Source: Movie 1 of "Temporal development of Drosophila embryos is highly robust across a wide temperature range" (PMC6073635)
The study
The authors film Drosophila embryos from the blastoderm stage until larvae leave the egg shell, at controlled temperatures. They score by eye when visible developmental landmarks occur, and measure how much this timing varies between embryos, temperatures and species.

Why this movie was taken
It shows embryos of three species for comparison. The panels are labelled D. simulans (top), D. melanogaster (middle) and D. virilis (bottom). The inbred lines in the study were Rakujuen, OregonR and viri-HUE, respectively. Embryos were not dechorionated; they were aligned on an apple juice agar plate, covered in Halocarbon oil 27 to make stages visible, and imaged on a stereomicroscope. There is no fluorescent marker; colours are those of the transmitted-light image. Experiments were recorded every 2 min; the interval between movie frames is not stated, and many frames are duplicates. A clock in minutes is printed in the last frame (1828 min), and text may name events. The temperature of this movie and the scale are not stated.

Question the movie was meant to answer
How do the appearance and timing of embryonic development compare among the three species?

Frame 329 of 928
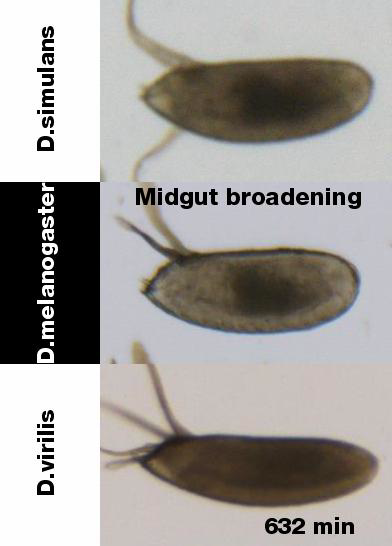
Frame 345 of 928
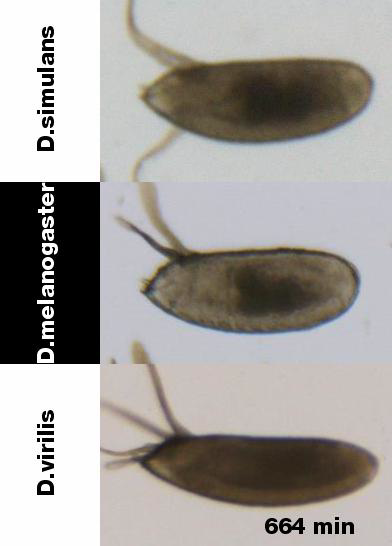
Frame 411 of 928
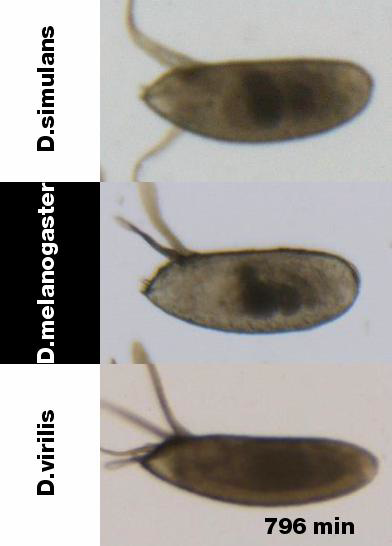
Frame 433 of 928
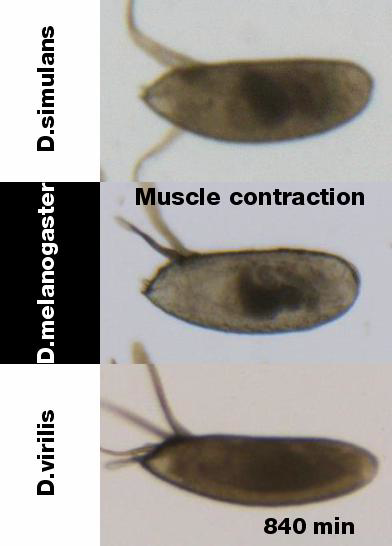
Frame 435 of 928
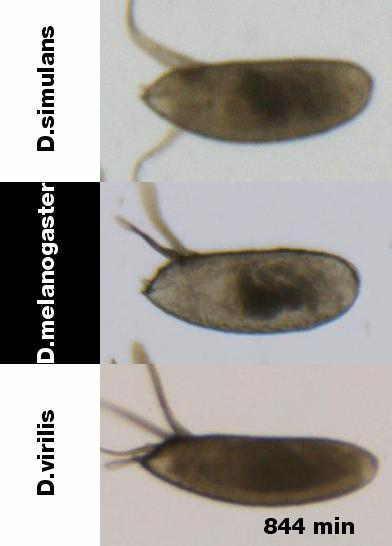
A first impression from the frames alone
D. simulans loses its lead across gut subdivision, coiling and muscle contraction, then regains it. Seen: D. simulans leads by about 56 min at midgut broadening (576 against 632). Its clear midgut division comes at about 728-752 min, after the first D. melanogaster clefts at about 708. Its chamber tilts around 824-840 min, when D. melanogaster lobes had already tilted by 776-796. Contraction is scored 144 min later (944 against 800), yet filling and hatching again come about 30 min earlier. Contraction to filling takes 148 min in D. simulans and 324 in D. melanogaster. Inference: several events that depend on visceral or somatic muscle drift late together, so the contraction score may not be an isolated scoring error. This could reflect a mesoderm or muscle module timed separately from epidermal and tracheal maturation. The opaque D. simulans egg could delay detection of both clefts and twitches.

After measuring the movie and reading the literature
Fly embryo ahead on schedule moves late
In the one D. simulans embryo filmed, the gut divides, the airways fill and the larva hatches about half an hour before the one D. melanogaster embryo, yet visible movement starts about 100-120 minutes later, and the source paper's own plots show the same reversal at three temperatures.

What cannot be tested here comes first: there is one embryo per species, one line per species, and no other movie. Mechanism is untested.

In this movie D. simulans leads D. melanogaster by 28-56 min at five labelled landmarks, but its contraction label comes 144 min later. The first reader proposed that gut division, coiling and contraction are late together, as a muscle module. I separated these claims.

Movement: ignoring the labels, frame-to-frame change begins at 828 min in D. melanogaster and 948 in D. simulans, and is sustained from 856 and 956. Head and posterior regions agree. Degrading D. melanogaster to the fine detail of D. simulans or worse still gives 828-856, so low contrast does not by itself make the gap. Against this, D. simulans shifts of up to about 1 px would be missed and faint gut-region changes occur from 832 min; my detector lags the D. melanogaster label by 28 min; and in D. virilis a motion rise precedes the label by about 165 min. Late visible movement is therefore seen; absence of any earlier weak twitch is not shown.

Gut: the first cleft appears at 660-668 min in D. simulans and 692-696 in D. melanogaster (frames). The lead is smaller than at broadening but not lost. The reader compared a later two-lobed stage with a first cleft. Coiling may be late in D. simulans, but the embryos lie at different roll and the stages cannot be matched. The whole-module idea fails at its first gut event.

The paper already holds the population data. Figure 2 and Figure S2a plot contraction later in D. simulans, with the other landmarks earlier, at 3 of 3 temperatures (54-98 embryos per group). By my eye-read medians, contraction falls at 0.72-0.73 of filling time in D. melanogaster and 0.85-0.93 in D. simulans, while broadening is 0.55-0.58 in both. These are eye-scored, so a constant bias is possible. I found no discussion in the text, which says D. simulans develops faster. Figures 3-5 were not opened as images; their captions plot no D. simulans landmark times.

Kuntz and Eisen report constant relative timing across species but did not analyse contraction. Normal tracheal filling with late movement is plausible, since filling needs muscle but not coordinated contraction.

Conclusion: the contraction reversal is real in the scoring and in this pair's visible motion, and is plotted but unremarked; the gut-subdivision part is wrong. A selective late start of movement is the best reading, not proven. Blind, fast, chorion-free recording of several lines would decide.

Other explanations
1. Low visibility in the D. simulans egg hides early, small twitches. FOR: movements up to about 1 px are missed; weak changes from 832 min; scorer and detector disagree in D. virilis. AGAINST: degraded melanogaster still scores 828-856; D. virilis, with lower embryo contrast, is scored at 0.77 and moves at 0.67 of filling time against 0.86-0.87 in simulans. 20%.
2. Constant scorer bias between species. FOR: scored delay 144 exceeds measured 100-120. AGAINST: unlabelled motion reproduces most of it in this pair. 10%.
3. Whole muscle/mesoderm module late, gut included (first reader). FOR: coiling may be late; lead shrinks from 56 to about 30 min. AGAINST: first cleft is early, not late. 12%.
4. Temperature or time-zero mismatch between panels. AGAINST: cannot delay one event and leave later ones leading. <3%.
5. Line, Wolbachia, food or oxygen rather than species. Oxygen reorders gut and head landmarks in D. melanogaster. Not excluded with one line per species; compatible with the delay being real.

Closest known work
Nearest: PMC6073635 (source, opened) plots the same reversal at three temperatures without comment. Left as new: only the unlabelled motion measure and the first-cleft comparison, each in 1 vs 1 embryo.
PMC3998915, Kuntz and Eisen (opened): 11 species incl. D. simulans, landmarks at the same relative time; contraction is listed among 36 events but not among the eight analysed, so it neither reports nor excludes this.
PMC4670008 (opened): oxygen reorders gut and head landmarks within D. melanogaster; no species comparison.
PMC11175612 (opened): onset of embryonic movement and a microRNA affecting it, D. melanogaster only in the passages read.
PMC4736026 (opened): differentiated muscle is needed for tracheal gas filling, coordinated contraction is not; no D. simulans in the passages read.
Searches found nothing closer.

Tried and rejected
Gut subdivision as late: rejected for the first cleft. Yolk tilt by ellipse orientation: not comparable, roll differs. Kymographs: clefts visible but rows not comparable. Opacity as the whole cause: not supported by the degradation control, though weak twitches remain open. Illumination or panel change: background flat at motion onset.

